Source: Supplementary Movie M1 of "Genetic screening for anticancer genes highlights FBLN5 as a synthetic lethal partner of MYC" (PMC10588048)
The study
The authors overexpress human cDNAs, one gene at a time, in normal and transformed cell lines and compare how the cells respond. One gene followed up is FBLN5 (fibulin 5, a secreted extracellular matrix glycoprotein), tested in CV-1 cells (African green monkey kidney, used as the normal model) and COS-7 cells (SV40-transformed CV-1).

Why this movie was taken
It follows live COS-7 cells co-transfected with GFP and FBLN5 plasmids (1:4). Companion movies show luciferase (negative control) and tBID (positive control, an apoptosis inducer) in place of FBLN5. Left panel (BF): transmitted light. Right panel (GFP): green fluorescence in greyscale, the reporter of transfected cells; it does not label FBLN5 itself. Wide-field microscope, 37 °C, 5% CO2; imaging began 8 h after transfection. The printed clock runs from 0 to 4160 min over 209 frames, about 20 min apart. Scale bar 50 µm.

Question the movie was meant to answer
What happens over time to the shape and behaviour of COS-7 cells, and of the GFP-positive ones in particular, after transfection with FBLN5?

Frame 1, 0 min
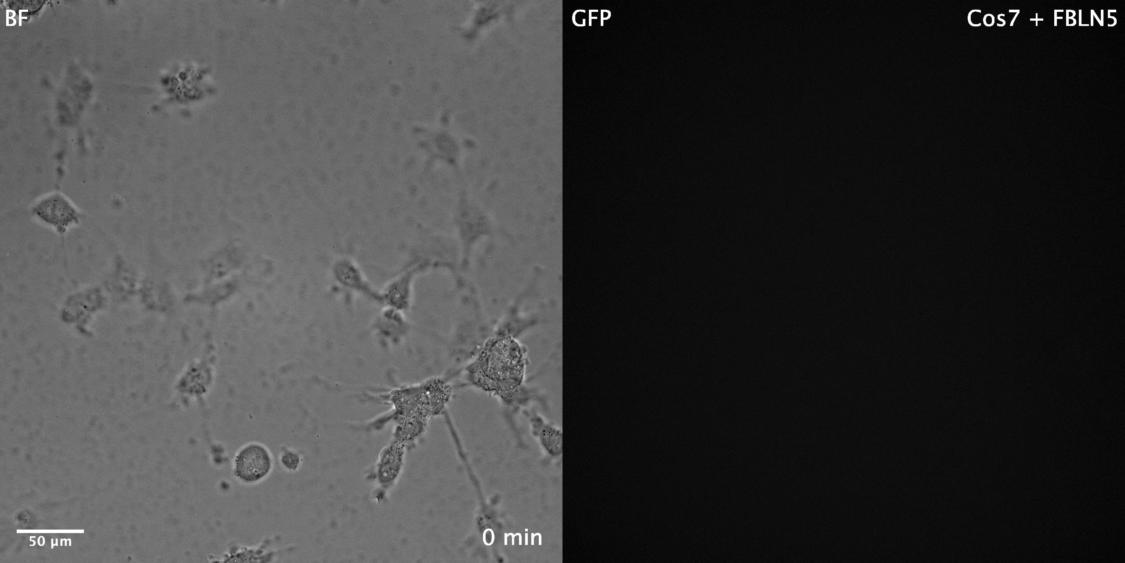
These COS-7 cells are fibroblast-like monkey kidney cells that normally attach through integrins, spread flat, crawl and divide. They carry SV40 large T antigen, which disables p53 and Rb and, if the plasmids contain an SV40 origin, also amplifies them. Cells that took up DNA should transcribe both genes: GFP stays inside and marks probable co-transfectants, while fibulin-5 passes through the secretory pathway into the matrix. In other work, fibulin-5 helps assemble elastic fibres and binds integrins through its RGD motif, so it could alter adhesion, survival or growth, and being secreted it could also reach GFP-negative neighbours. The experiment asks which of these responses follows.

At 8 h after transfection, no cell yet shows detectable GFP, so reporter protein has not accumulated to a visible level; fibulin-5 itself is not reported. The culture is sparse and poorly spread: many cells have small, granular bodies with thin processes, some linking neighbours, and a few form a compact cluster. One cell is smoothly round, which could mean mitosis, weak attachment or early injury. This shape predates visible expression, so it probably reflects recent plating or transfection stress, and later changes must be judged against this baseline.

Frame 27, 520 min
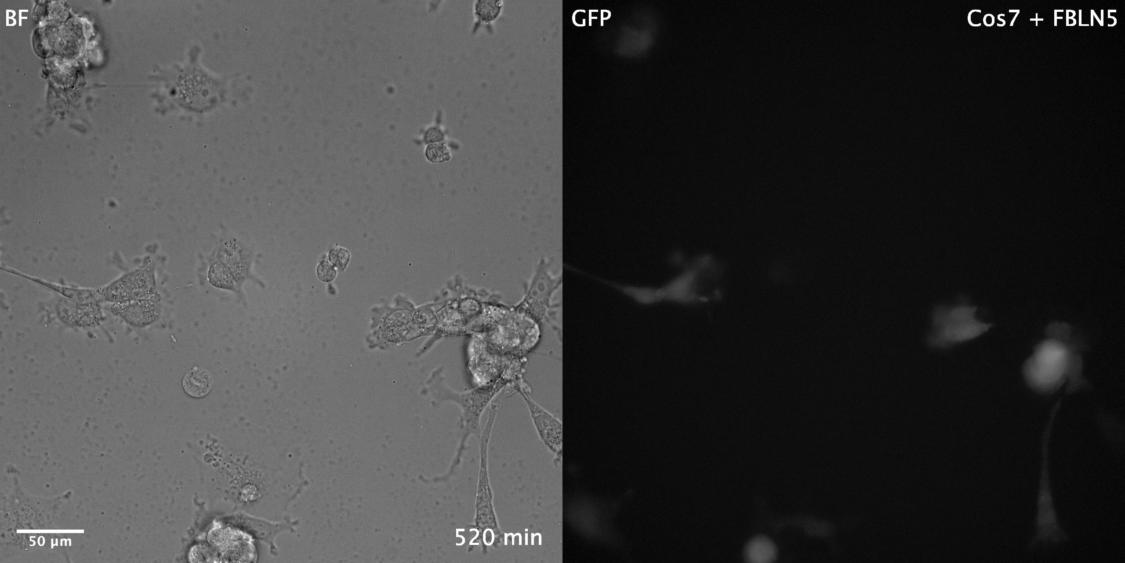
Transfected cells have begun making reporter, while GFP-negative neighbours keep entering mitosis. GFP becomes clearly detectable by about 160 min (nearly 11 h after transfection) in a cell of the large cluster's outlying arm, which then rounds, is drawn into the cluster and brightens steadily. Others follow later and stay dimmer, probably because they received different plasmid doses or began expression at different times. Fibulin-5 is probably being made in many of these cells, but its secretion is unseen.

No shared response is evident yet: the brightest cell is round within the cluster, while others are spread or drawn into long processes. The clusters are compact and piled up, probably through cell–cell adhesion and contraction; the upper one moved in from outside the field between about 60 and 180 min, and GFP-negative cells may contribute.

Several GFP-negative cells round smoothly by 440 min. Two have become paired bodies by 460 min and are still paired at 520 min, while a third shows a central band like a metaphase plate, so these are probably mitoses. The round cell at time zero flattens within 40 min into irregular spread and rounded parts and is a thin sheet by 180 min, so it could have divided or simply respread. Rounding alone therefore cannot be read as death.

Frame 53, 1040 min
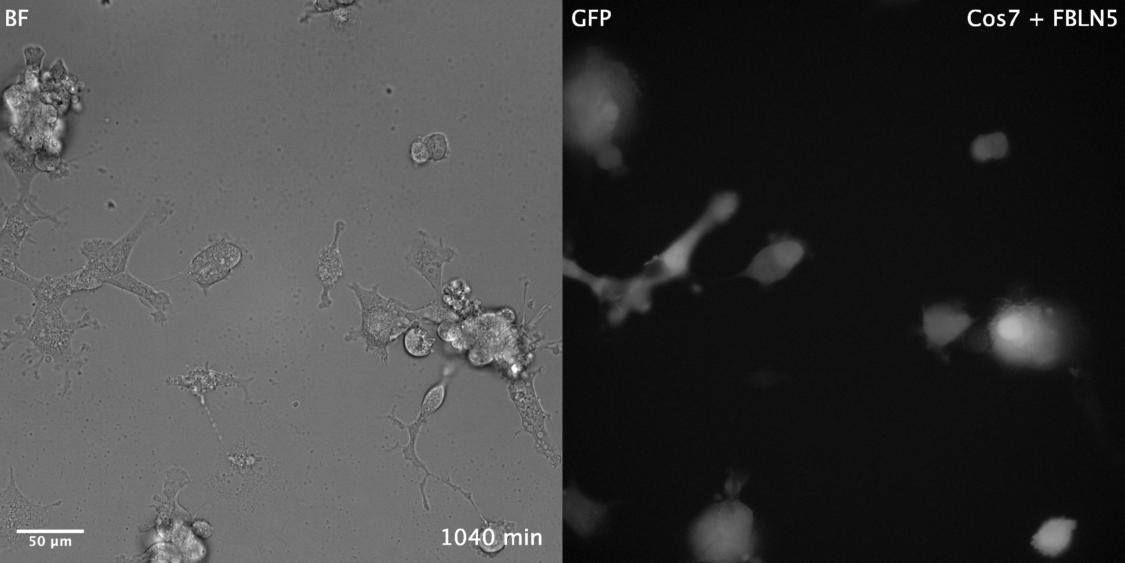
The transfected cells keep accumulating reporter and remain active, but still show no common shape response. Two more isolated cells become clearly GFP-positive, one by 700 min and another by 780 min, fitting variable plasmid uptake or delayed expression. One positive cell extends a long arm, while another contacts its neighbour and then retracts into a compact oval. The cell below the large cluster pulls in its long process by 640 min and stays compact and bright. Clusters brighten too, though wide-field light adds up through piled cells.

Mitosis goes wrong repeatedly here. Both pairs seen at 520 min regain a single outline by about 660–700 min, so cytokinesis probably failed and left binucleate cells. The upper of these is the cell that turns GFP-positive by 780 min; it rounds again by 940 min and appears as two bodies by 1040 min, possibly another division. The cell with the metaphase-like plate is still round at 600 min, then shrinks and turns granular at 620 min without clear daughters.

Other damage is also not clearly in positive cells. A GFP-negative cell beside the upper cluster rounds by 960 min and blisters by 980–1020 min, and a grape-like body without distinct GFP appears beside the large cluster at 1040 min, suggesting apoptotic blebbing. Secreted fibulin-5, transfection stress or unrelated injury could all contribute.

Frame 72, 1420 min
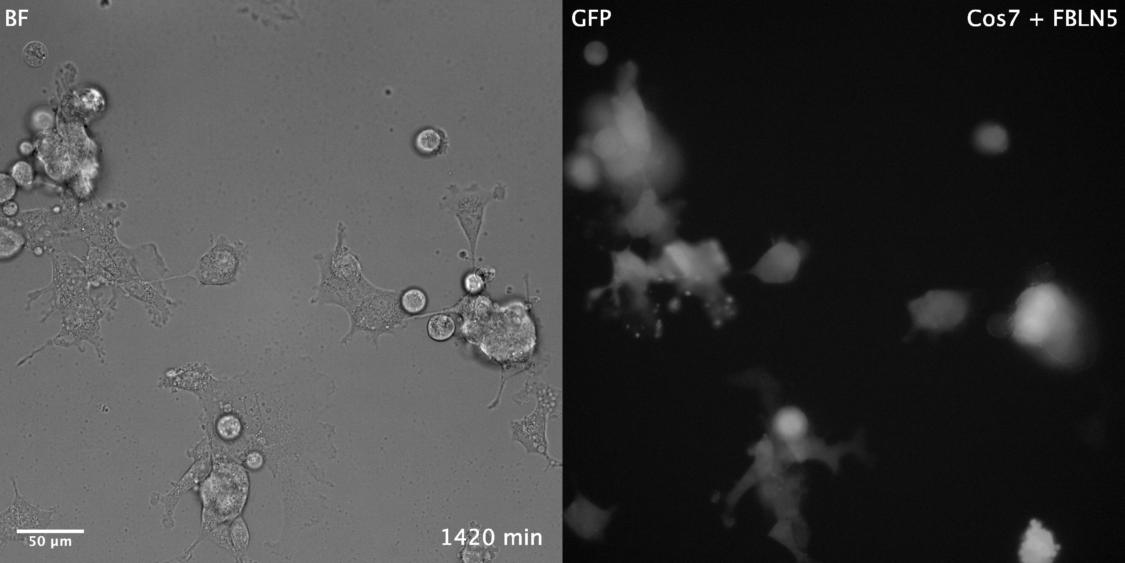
The transfected cells are splitting into two outcomes: some stay attached and motile, while others round up or bleb. The GFP-positive cell with the long arm thins and withdraws it after 1160 min, then spreads broadly against its neighbours, leaving GFP-filled beads at its margins, probably retraction remnants. Positive cells also spread out of the upper and lower clusters, so expression at this level does not abolish adhesion.

Other positive cells fare worse. The bright cell at the lower edge becomes knobbly from about 1240 min, suggesting blebbing, and a round positive cell sits on the lower cluster by 1320 min. By 1420 min several rounded bodies, some GFP-positive, surround the upper cluster. The upper two-bodied cell becomes one sphere by 1300 min, so its division probably failed again or was never a division.

The grape-like body without distinct GFP shrinks into a small refractile sphere, supporting apoptosis. A branched GFP-negative cell beneath the large cluster loses its hold at about 1300 min and is gone 20 min later. Beside that cluster, a cell with only faint GFP has stayed round since about 940 min, far too long for ordinary mitosis. Damage therefore is not confined to bright expressers, and fibulin-5 cannot be singled out without the luciferase control.

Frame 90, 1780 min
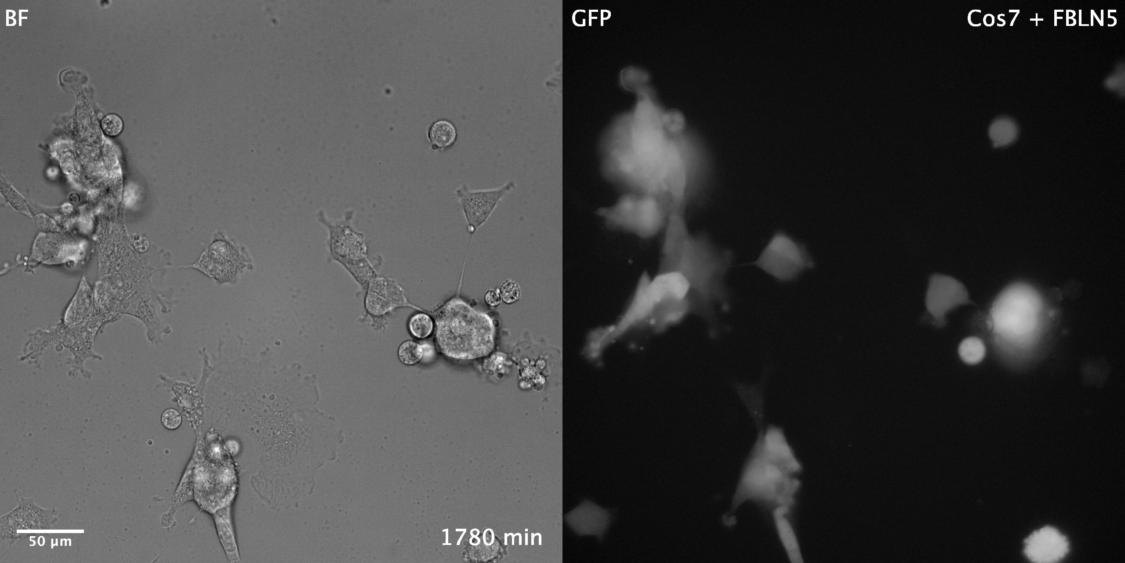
The population keeps splitting between cells that hold the substrate and cells that lose it, and both fates still include GFP-positive cells. The round positive cell on the lower cluster is gone from there by 1720 min. A similar sphere appears in open space at that time and beside the large cluster from 1740 min, so it probably detached and drifted, which argues against mitotic rounding. The upper positive sphere has stayed round for about eight hours, also too long for mitosis. The knobbly lower-edge cell keeps its bright GFP, so its membrane has probably not ruptured.

Other positive cells remain adherent: one below the upper cluster elongates, trailing GFP-filled beads, and the lower cluster extends a long process. The widest spreading belongs to a very thin cell without distinct GFP beside the lower cluster, whose scalloped margin keeps shifting and which covers roughly 95 by 125 µm at 1780 min; medium shared with expressers does not stop it.

Beside the large cluster, a cell with barely detectable GFP rounds by 1660 min and breaks into grape-like bodies by 1740 min, probably apoptosis. A GFP-negative cell rounds, looks paired at 1720 min and then spreads again, so it may have divided. Visible GFP still does not predict fate.

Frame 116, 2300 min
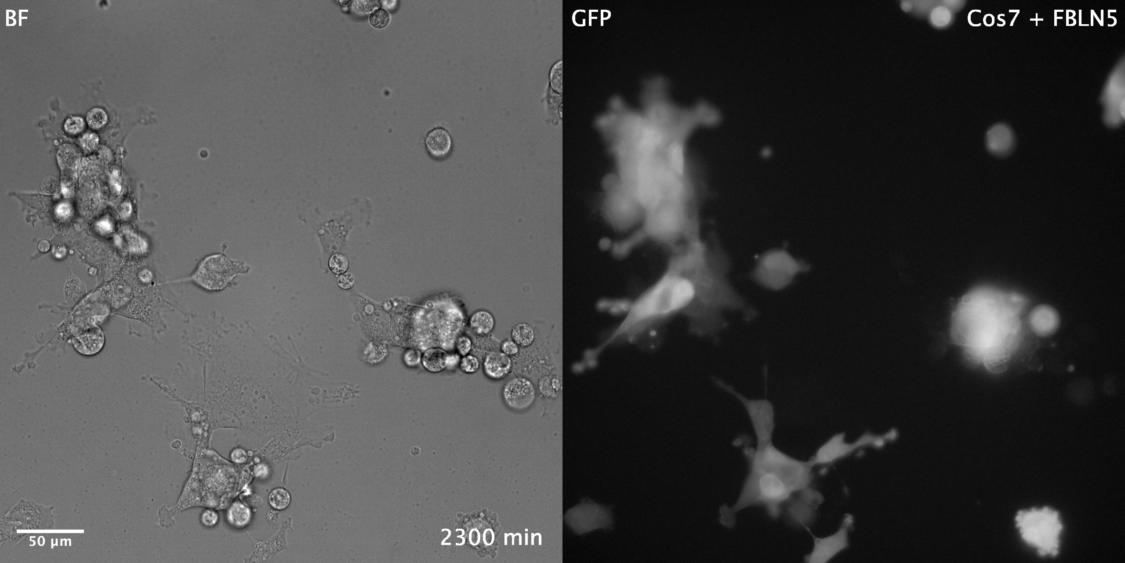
More cells are losing substrate grip, yet the GFP-positive survivors still crawl and remodel their adhesions. By 2300 min rounded bodies ring all three clusters. Around the large cluster most lack distinct GFP, so rounding is not limited to visible expressers. Secreted fibulin-5 could contribute, but so could crowding, transfection stress or spheres drifting in and sticking. One bright sphere moves around the large cluster, and others appear briefly in open space, which fits loose, detached cells. The upper positive sphere has now stayed round for over 16 hours, but it and the knobbly lower-edge cell keep their GFP, so neither has obviously lysed.

The lower cluster flattens while a positive cell pushes out a knobbly arm that lengthens by 2220 min. The long process noted earlier was probably a separate cell, since it pulls away by 2120 min. The positive cell beside the large cluster is drawn into it, probably through cell–cell adhesion, while the upper cluster sends out new protrusions.

The very thin cell without distinct GFP pushes a broad, curved front toward the upper cluster until about 2060 min. Its margin then breaks into radial strands by 2180–2300 min, probably retraction fibres, so its grip weakens without rounding.

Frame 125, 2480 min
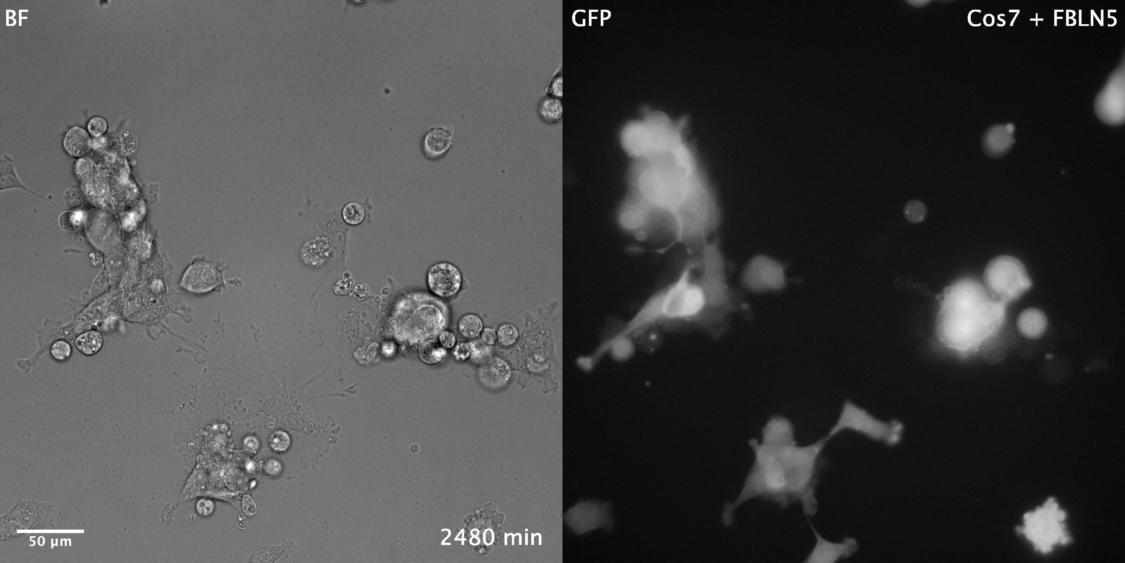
Detached cells are being recaptured by the clusters, showing that loss of substrate grip does not abolish cell–cell stickiness. A bright GFP-positive sphere beside the upper positive sphere at 2400 min is near the large cluster 20 min later, roughly 90 µm away and too far for crawling, so it drifted. It docks by 2440 min and stays, touching a knob that the cluster had already extended, probably held by adhesion molecules. A smaller positive sphere similarly lodges against the tail of the upper cluster. The spheres' GFP suggests intact membranes, not necessarily health. Such arrivals mean that rounded cells around a cluster need not have rounded there.

Adherent positive cells are still contractile. After 2440 min, the upper cluster withdraws its top protrusions into smooth lobes, and one lower-cluster cell pulls in its long process and becomes compact. In contrast, that cluster's knobbly arm broadens into a flattened end on a thin stalk, so adhesion persists there. The upper positive sphere now bears a small bleb.

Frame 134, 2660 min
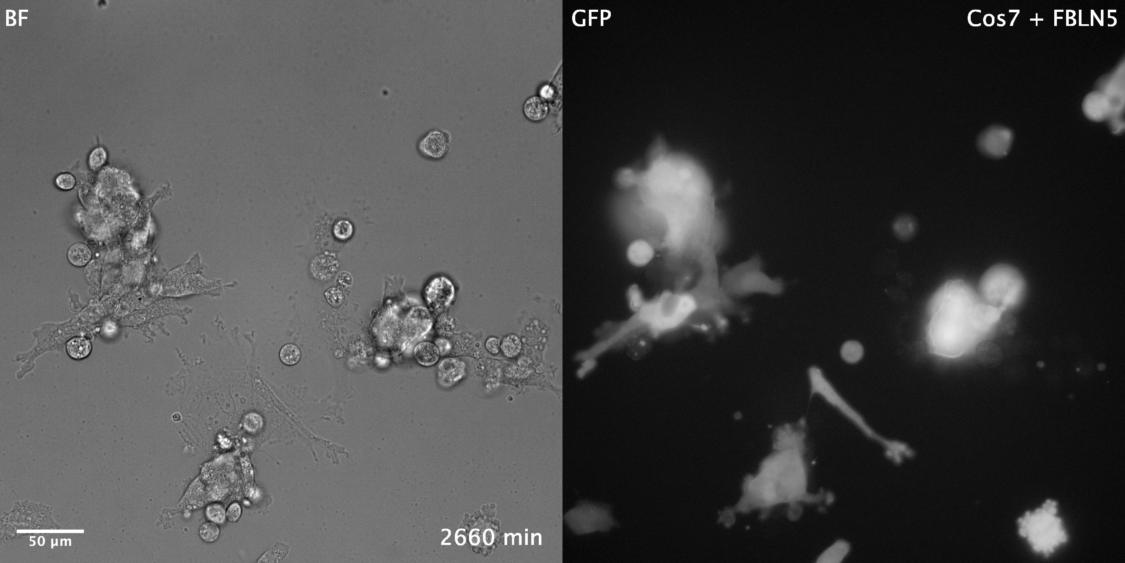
The attached GFP-positive cells are rearranging in opposite directions, so they still have working adhesions and actomyosin. The top of the upper cluster keeps contracting, heaping into a compact dome by 2640 min, while its base sends out branched protrusions. The neighbouring oval cell, now pointed, spreads alongside that base. The knobbly arm of the lower cluster proves to be largely a separate cell: its stalk thins to a thread as the cell stretches into a slender spindle by 2640 min. The cluster behind it loses its pointed processes and compacts.

Cell–cell capture can be lasting or reversible. The large sphere that docked on the large cluster at 2440 min is still there at 2660 min, pressed close to the cluster's knob. The smaller bright sphere beside it, which had sat against the cluster for about 13 hours, leaves between 2520 and 2540 min. A similar sphere appears beside the upper cluster at 2560 min, possibly the same cell, and another drifts in open space by about 2660 min. The upper positive sphere becomes less regular, which could mean blebbing or weak reattachment, yet it retains GFP.

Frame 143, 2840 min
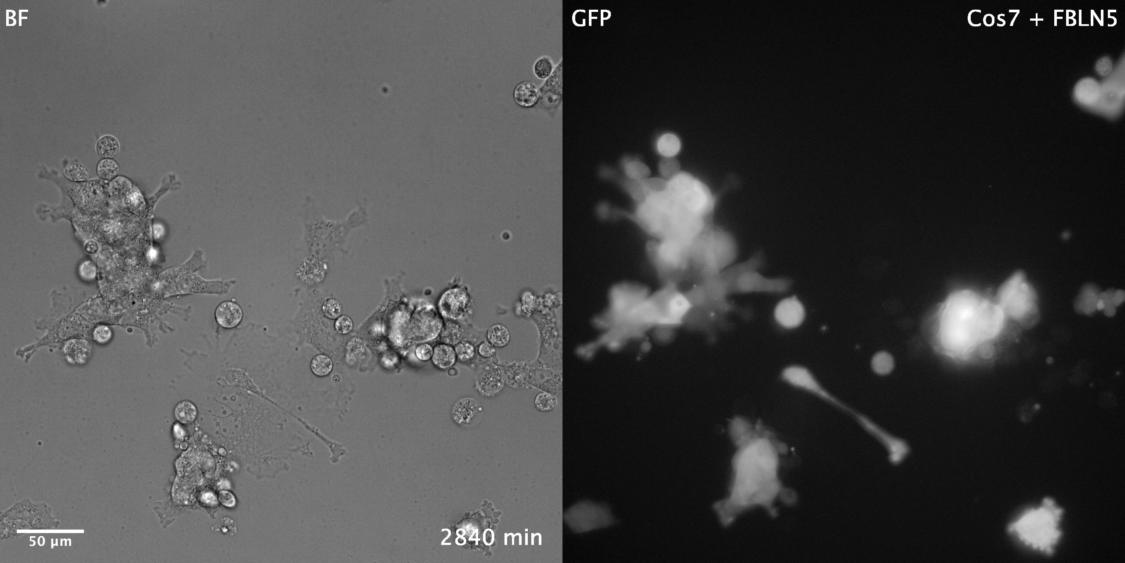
The attached GFP-positive cells can reverse their contraction, so the compacting seen earlier was not an irreversible collapse. The upper cluster's dome lowers from about 2760 min and pushes out blunt, knobby arms at its top, probably through renewed actin-driven protrusion and adhesion. The knobbly lower-edge cell alternates between knobs and pointed corners, so its knobs were not clearly a committed apoptotic state. In contrast, the lower cluster withdraws its corners. The threads linking it to the spindle cell are no longer visible by 2840 min, while that cell gathers its bulk at one end and thins its middle.

The upper positive sphere, in place for about a day, lifts out of focus at 2780 min, is lobed at 2800 min and gone by 2820 min. A lobed body with nearly the same total GFP then lies at the outer side of the large cluster, about 130 µm away, so the sphere probably detached, drifted and lodged there without losing its contents. A different, brighter positive sphere arrives beside the upper cluster's base. A cell without distinct GFP between the upper and large clusters spreads a forked front, so the substrate still supports attachment.

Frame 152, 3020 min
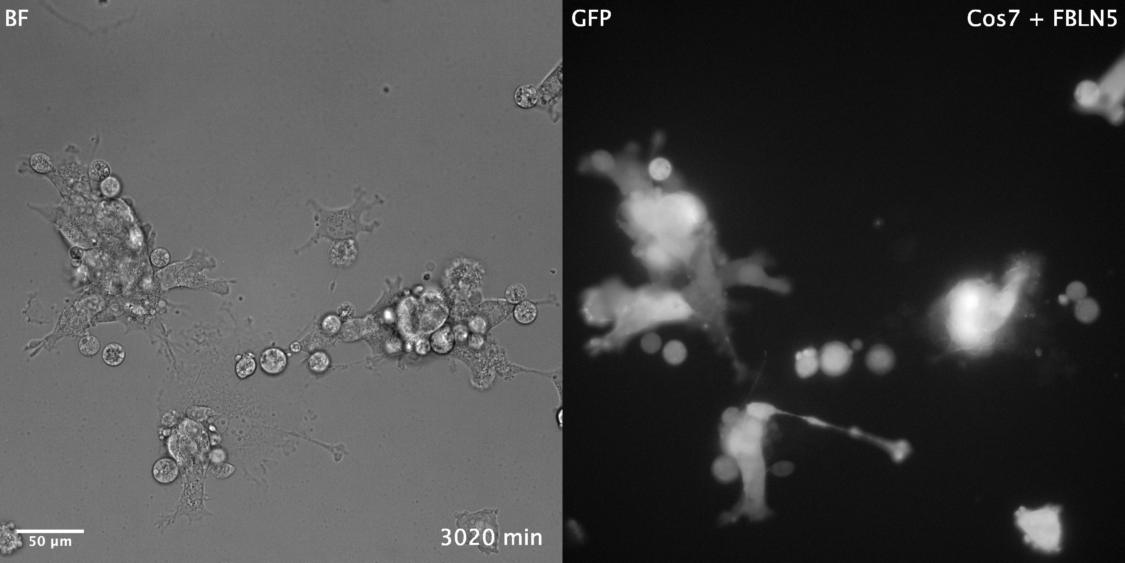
The GFP-positive cells still regain contact after separating, so adhesion and motility persist about 58 h after transfection. The spindle cell's bulky end advances to the lower cluster and docks by 2960 min, while its far foot stays anchored and its middle stretches into a thin, beaded tail, probably because rear release lags. Beneath it, the lower cluster pushes out a flattened foot, reversing its recent compaction. A dim positive cell at the upper cluster's base sends a long process toward the lower cluster from about 2960 min, although no stable contact is clear.

Damage continues alongside. The positive sphere that docked on the large cluster at 2440 min balloons from about 2920 min, loses most of its GFP by 3000 min and is a swollen, granular body by 3020 min. Swelling with loss of a soluble protein suggests membrane rupture, though defocus adds to the dimming; recapture by a cluster therefore did not save it. The cluster's own positive arm now shows on that side. Positive spheres line up near that cluster, one bearing a small bleb and another, newly arrived, lumpy, perhaps apoptotic. The forked cell without distinct GFP becomes star-shaped and remains attached.

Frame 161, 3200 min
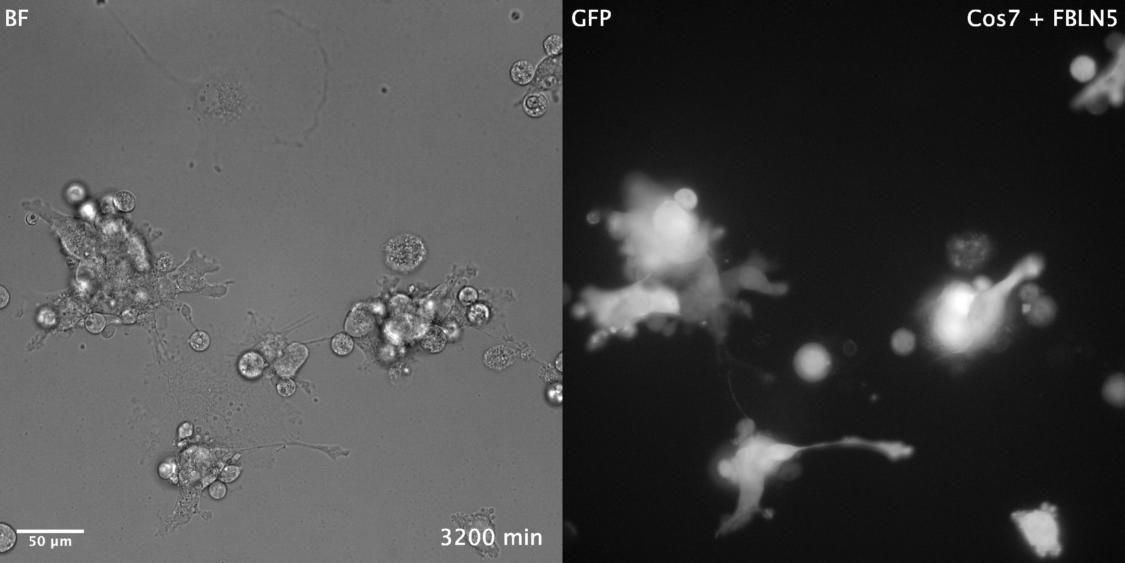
The GFP-positive cells keep swapping protrusion for contraction. The upper cluster withdraws its top arms into a dome by 3080 min, leaving a thin thread to a distal knob that is gone by 3200 min. The spindle cell merges more fully with the lower cluster while its tail stays anchored. A fine GFP-filled thread from that cluster sweeps freely until about 3120 min, then appears to meet the upper cluster's process and remains there, probably a retraction fibre or filopodium-like bridge.

Cells are still being lost. The lumpy positive body breaks into grape-like lobes by 3120 min and then leaves a dimmer body, which supports apoptosis. The swollen, granular body, now with faint, speckled GFP, comes off the large cluster by 3200 min, fitting a leaky membrane. The star-shaped cell retracts and leaves its place by 3140 min, when a round GFP-negative body is out of focus above the substrate; by 3160 min such a body has settled beside a positive sphere about 105 µm from the start. It probably detached whole and was recaptured.

Meanwhile a GFP-negative cell crawls in from above the upper cluster, thinly spread with a broad, curved front and long tail. The shared medium therefore does not stop every cell from spreading.

